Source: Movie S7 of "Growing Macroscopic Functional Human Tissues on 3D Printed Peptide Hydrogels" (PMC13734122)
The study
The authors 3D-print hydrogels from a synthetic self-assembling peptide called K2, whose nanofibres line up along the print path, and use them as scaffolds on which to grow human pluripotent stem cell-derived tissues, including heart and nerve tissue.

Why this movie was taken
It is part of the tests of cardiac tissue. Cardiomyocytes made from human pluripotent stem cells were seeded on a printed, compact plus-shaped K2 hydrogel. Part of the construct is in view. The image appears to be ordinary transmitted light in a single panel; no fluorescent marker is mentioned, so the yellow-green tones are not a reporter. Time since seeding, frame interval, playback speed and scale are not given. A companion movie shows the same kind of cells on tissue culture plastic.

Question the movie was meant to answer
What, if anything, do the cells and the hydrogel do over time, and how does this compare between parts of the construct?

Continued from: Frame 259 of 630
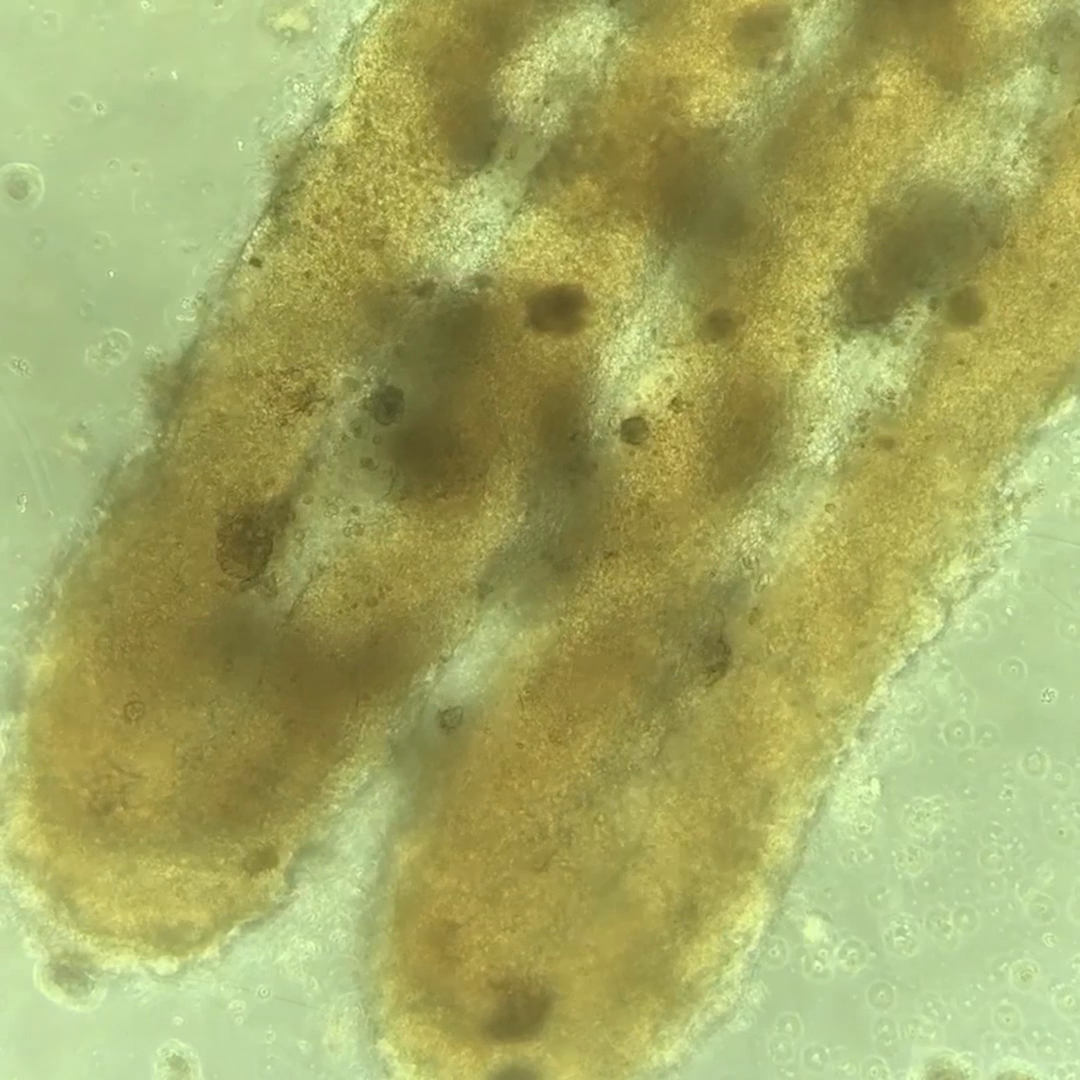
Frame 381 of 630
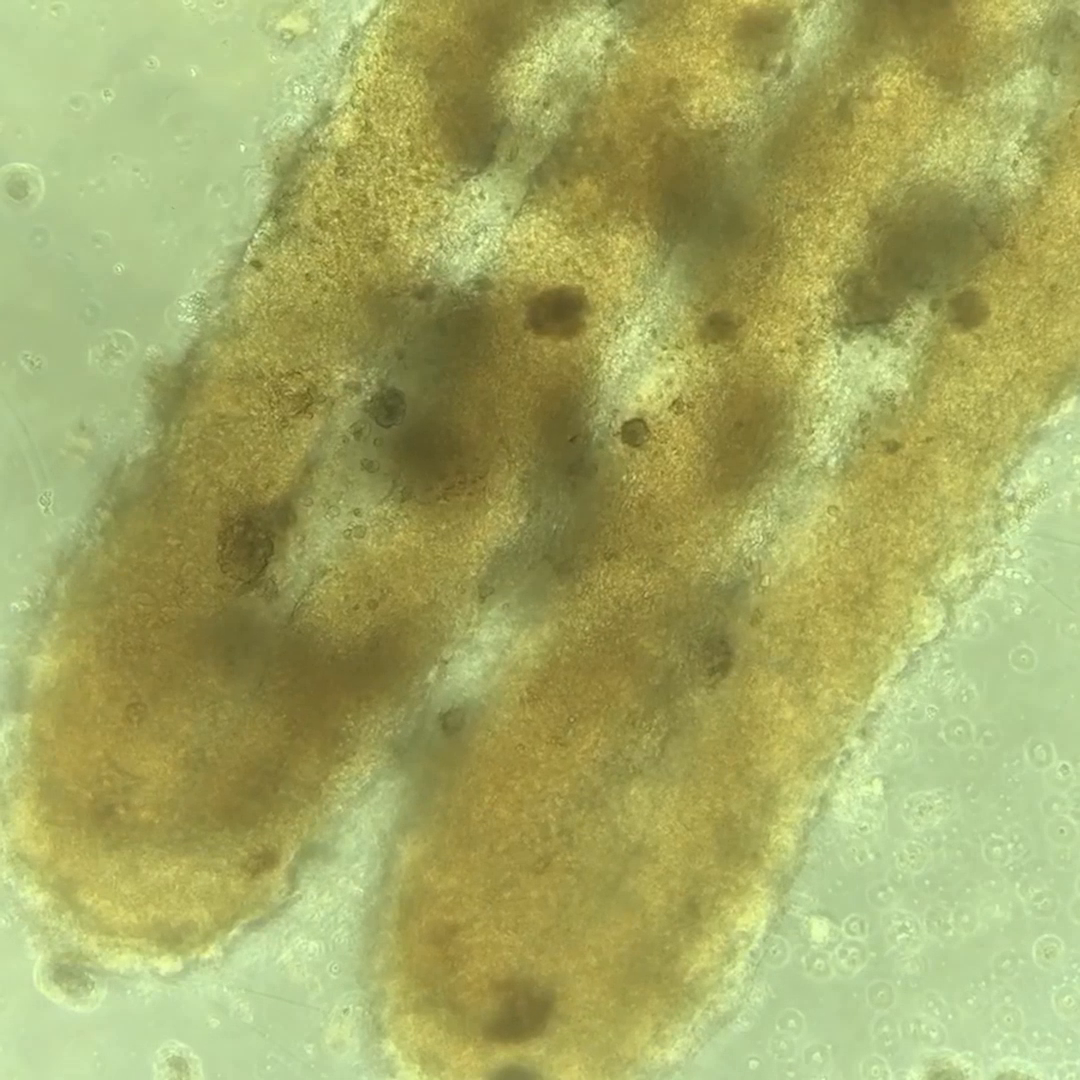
The cardiomyocytes beat three more times, and the beats grow weaker: travel of the outer tip in the last is about two-thirds of that in the first. They also come slightly sooner after one another, so shorter filling of calcium stores could reduce each release, though a change in how the gel is loaded is equally possible. The strand ends relax to slightly short of their former extension, but the cleft and aggregates keep their arrangement, which argues against tearing or loss of attachment.

In the latest complete beat, the free ends draw inward within about a sixth of the cycle, and most of the recoil is over by about its midpoint. The small central aggregate sharpens as strand texture near the cleft blurs, then both reverse, again indicating vertical movement. The whole visible construct, tips and central aggregates together, also sways toward the outer strand, starting a few frames after the pull. The loose cell under the outer tip stays fixed, so the sway belongs to the construct and not to the stage.

Another loose cell, beyond the cleft, is drawn toward the construct in each pull and returns. Several loose dish cells have changed position while others stayed. The movers are probably unattached and carried by medium, perhaps stirred by the beating.

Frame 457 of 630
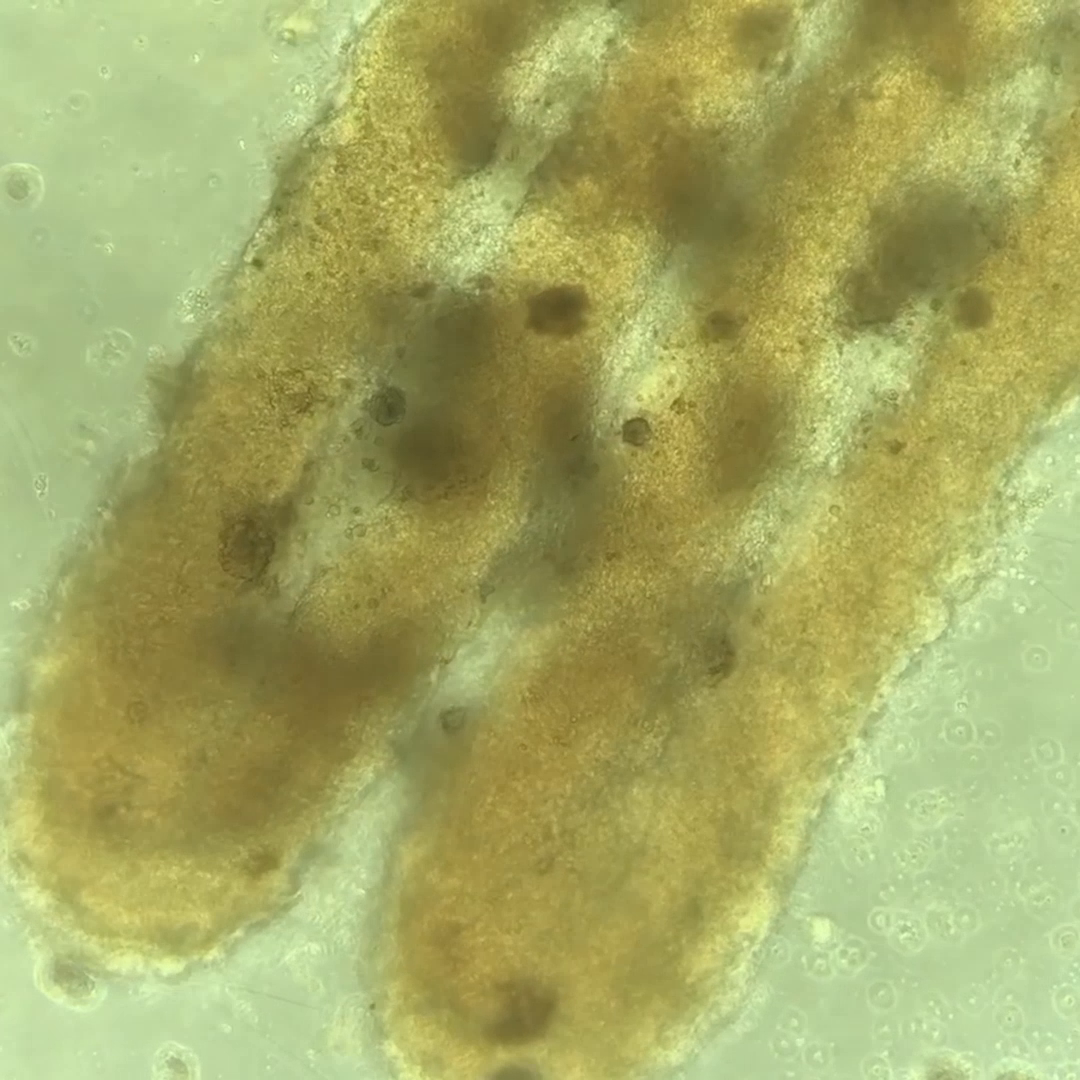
The cardiomyocytes beat twice more and the beats recover strength: the second moves the outer tip visibly farther than the first, so the recent weakening was not progressive fatigue. The gel still returns close to its resting shape, with strand ends, cleft and aggregates almost where they were and no visible compaction or detachment. Each contraction is probably loading the K2 matrix largely within its elastic range, though force is not measured here.

In the latest beat, the construct rests briefly, both free ends draw inward together, and recoil takes longer than the pull. The inner-strand aggregate near the cleft blurs while a central one sharpens, then both revert, again showing vertical movement. The central aggregates and the strand ends sway together toward the outer strand, starting slightly later than the inward pull and returning slowly. The loose cell under the outer tip does not move with them, so this is real motion of the construct; delayed viscoelastic transmission, or rocking of a loosely held gel, could produce it.

More loose dish cells have moved while others stay fixed, supporting passive transport.

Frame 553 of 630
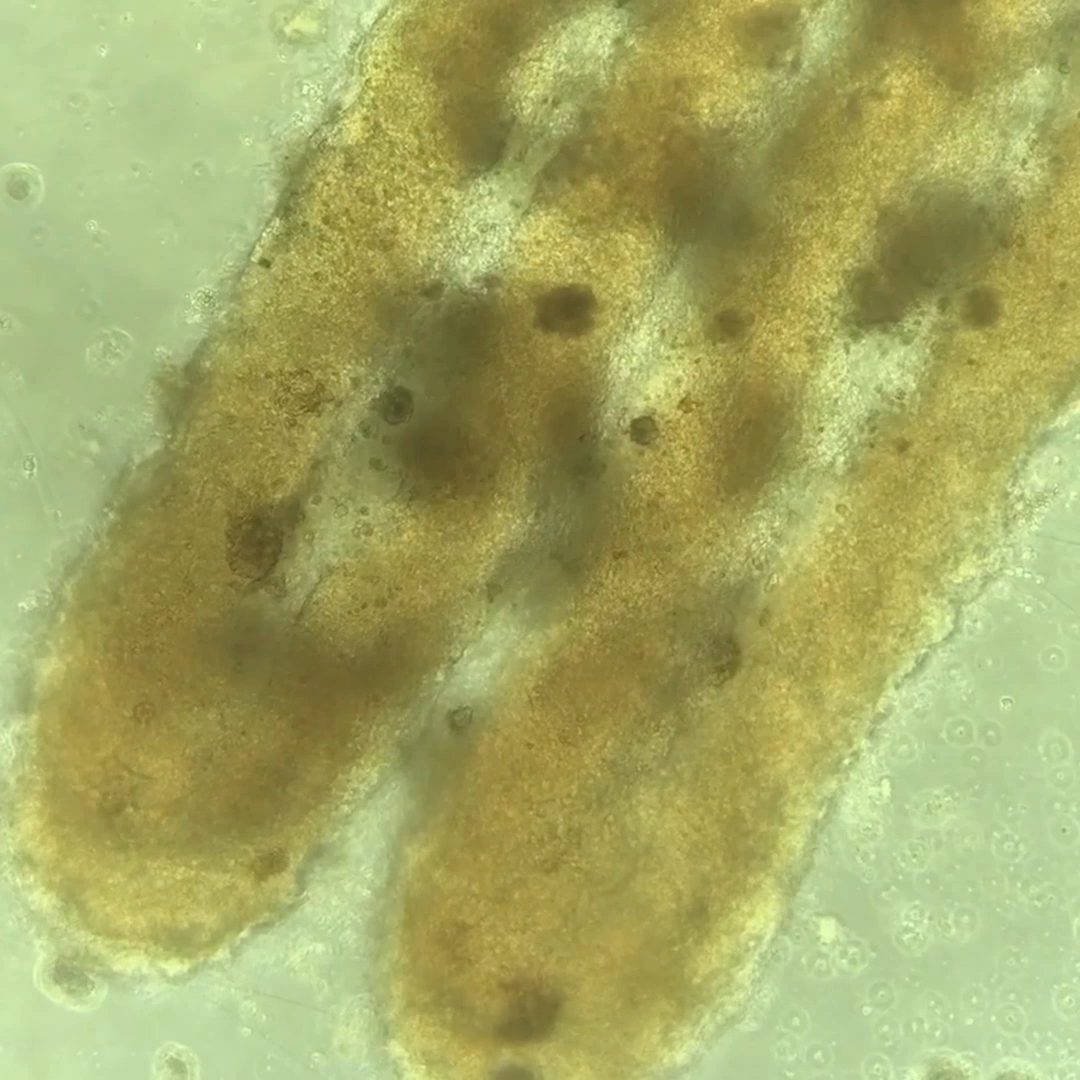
The cardiomyocytes drive two more beats, among the strongest so far, so excitability, contraction and adhesion to the gel appear preserved. In the latest beat, both free ends rest, pull inward quickly, stay drawn in briefly, then recoil over a longer time. Central aggregates again move less lengthwise than the tips, and both strands stay in step.

The whole visible construct now rests farther toward the inner-strand side while several dish cells hold still. The offset is present when the rest before each pull is compared, so it is not just a difference in beat phase. It is shared by tips, cleft and central aggregates, so the gel is probably sliding or swinging slowly across the dish, as a loosely anchored body driven by its own beating might, rather than being remodelled. Passive drift in the medium is also possible. On top of this, the tips and central aggregates sway together toward the outer strand during the beat and return. The central aggregate that sharpens stays sharp through early recoil, again suggesting vertical movement that outlasts the pull.

The cleft and strand outlines show no compaction or tearing. Some loose dish cells have moved again, probably carried passively. Synchrony still cannot distinguish gap-junction coupling from mechanical dragging.

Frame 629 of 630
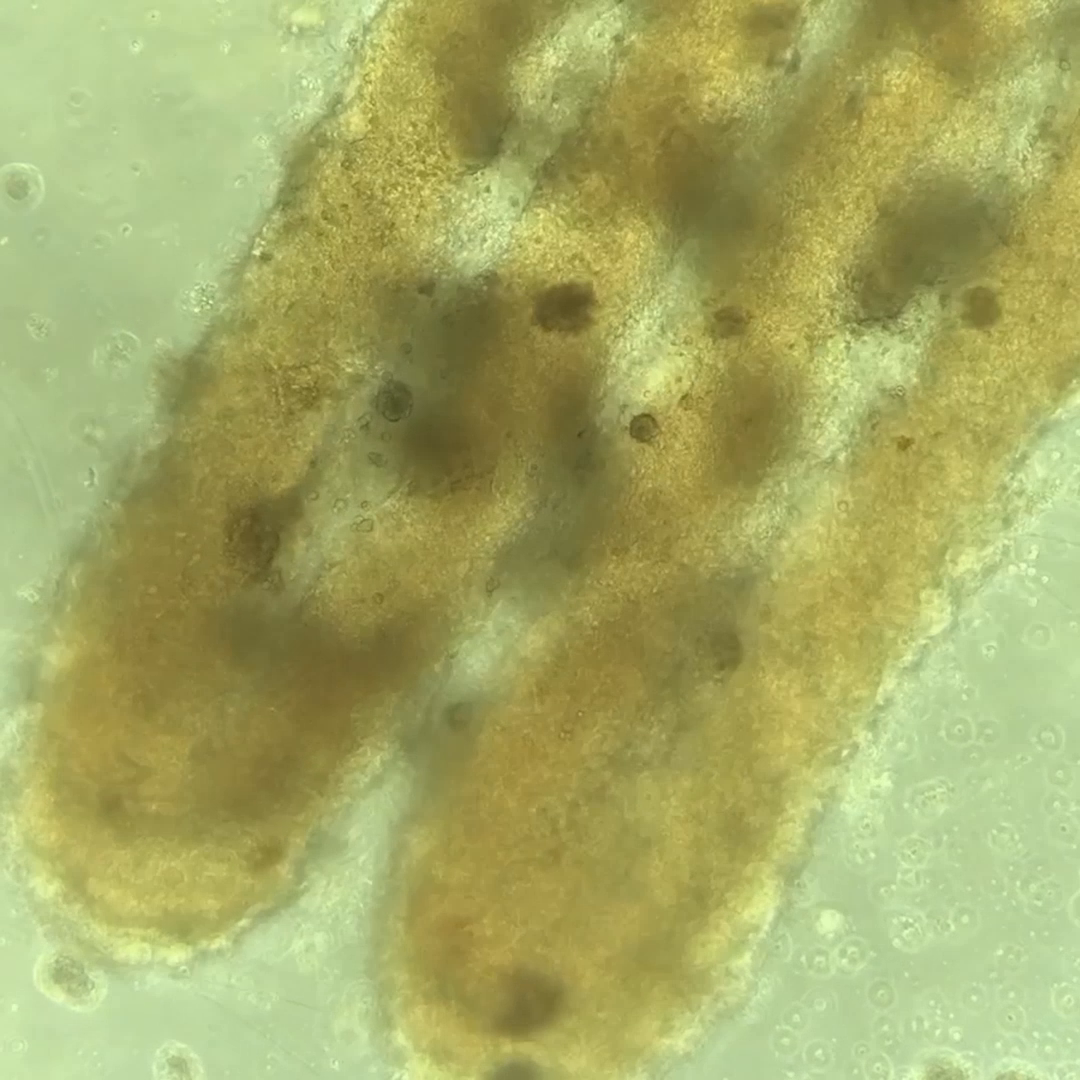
The cardiomyocytes complete another beat and begin a last one, which the film leaves still recoiling. In this last beat both free ends rest extended, pull inward together within about a fifth of the cycle, then start to relax. The outer tip is therefore still drawn back from the loose cell it overlapped at the last note, while that cell stays in place. This is unfinished release rather than compaction. The large outer-strand aggregate and the one in the cleft remain partly blurred, and the small central aggregate is only partly losing its sharpness, so vertical displacement is also still recovering. Slow calcium reuptake and viscoelastic gel recoil could both contribute.

Between the two beats the strands jitter sideways together while the dish cells stay still, and the construct rests a little farther toward the inner-strand side, so it is probably only loosely anchored to the dish.

One beat lasts about 43 frames, and the film holds fifteen, so it supports sustained beating over that short run rather than long-term endurance. Both strands stay in phase throughout, but gap-junction coupling still cannot be separated from mechanical dragging without calcium or voltage imaging.

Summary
Cardiomyocytes on the K2 gel contract rhythmically and bend a soft scaffold that recoils after each beat. Tracking shows 15 beats in 630 frames, peaking near frames 17, 59, 99 and 139, and last near 619. Intervals between pulls are 39–46 frames (mean 43); the rate per second is unknown. The first pull (frame 11), its recoil (33) and the rest that follows (45) are one beat, overlaid by a focus change before about frame 20 and by stage drift before about frame 80.

In each beat, both free ends draw inward within about a sixth to a quarter of the cycle, stay drawn in, recoil more slowly, then rest. Myosin shortening, calcium reuptake and viscoelastic recoil would fit, although none was measured. Beat size waxes and wanes: the outer tip's travel is greatest near frames 225 and 527, and about 40% smaller near 349. Shape between beats is nearly kept, with no visible compaction or tearing, but the construct slides slowly sideways over the dish. Frame 629 stops in mid-recoil, so its drawn-back tips are not remodelling.

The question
The movie clearly shows that the construct beats and that the gel deforms and recovers. It answers the comparison between parts only partly. Both strands move in phase, the outer strand's free end travels farthest (about twice as far as the aggregate near the inner tip), central aggregates move little lengthwise, and one deep in the inner strand moves mainly sideways. Some dish cells stay fixed, a few near the gel are drawn in and returned with the beat, and others are probably carried by medium. Shared timing could come from gap-junction coupling or from one contracting region dragging passive gel, and the force source is not localised. In the companion calcium film, most sampled regions across the strands brighten together within its coarse sampling, which favours coupling in such constructs but does not test this one. The film cannot show fibre alignment, force, any advantage over plastic, or what a more flexible print would do.

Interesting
1. The resting construct shifts toward the inner-strand side between about frames 130 and 605, by roughly two-thirds or more of one beat's tip travel, while dish cells stay fixed. Slipping of a loosely anchored gel driven by its beating, or passive drift, could cause this. Confidence in the shift is high, in its cause low. Anchoring the gel, or stopping the beat with blebbistatin, would separate these.

2. In each beat the tips and central aggregates sway together toward the outer strand, starting a few frames after the inward pull, and some aggregates blur as others sharpen, then revert. The construct probably tilts or lifts. The fixed dish cells rule out stage motion, but viscoelastic delay, uneven anchoring or a second contracting region remain possible. Confidence in vertical movement is moderate, since focus alone gives no direction. Volumetric imaging or a side view would measure it.

3. Smaller beats tend to follow shorter intervals, as incomplete refilling of calcium stores might produce. Confidence is low: the correlation is weak (about 0.5 over 13 intervals), and changing gel position or friction could alter travel instead. Paced, timestamped recordings with calcium imaging would test it.

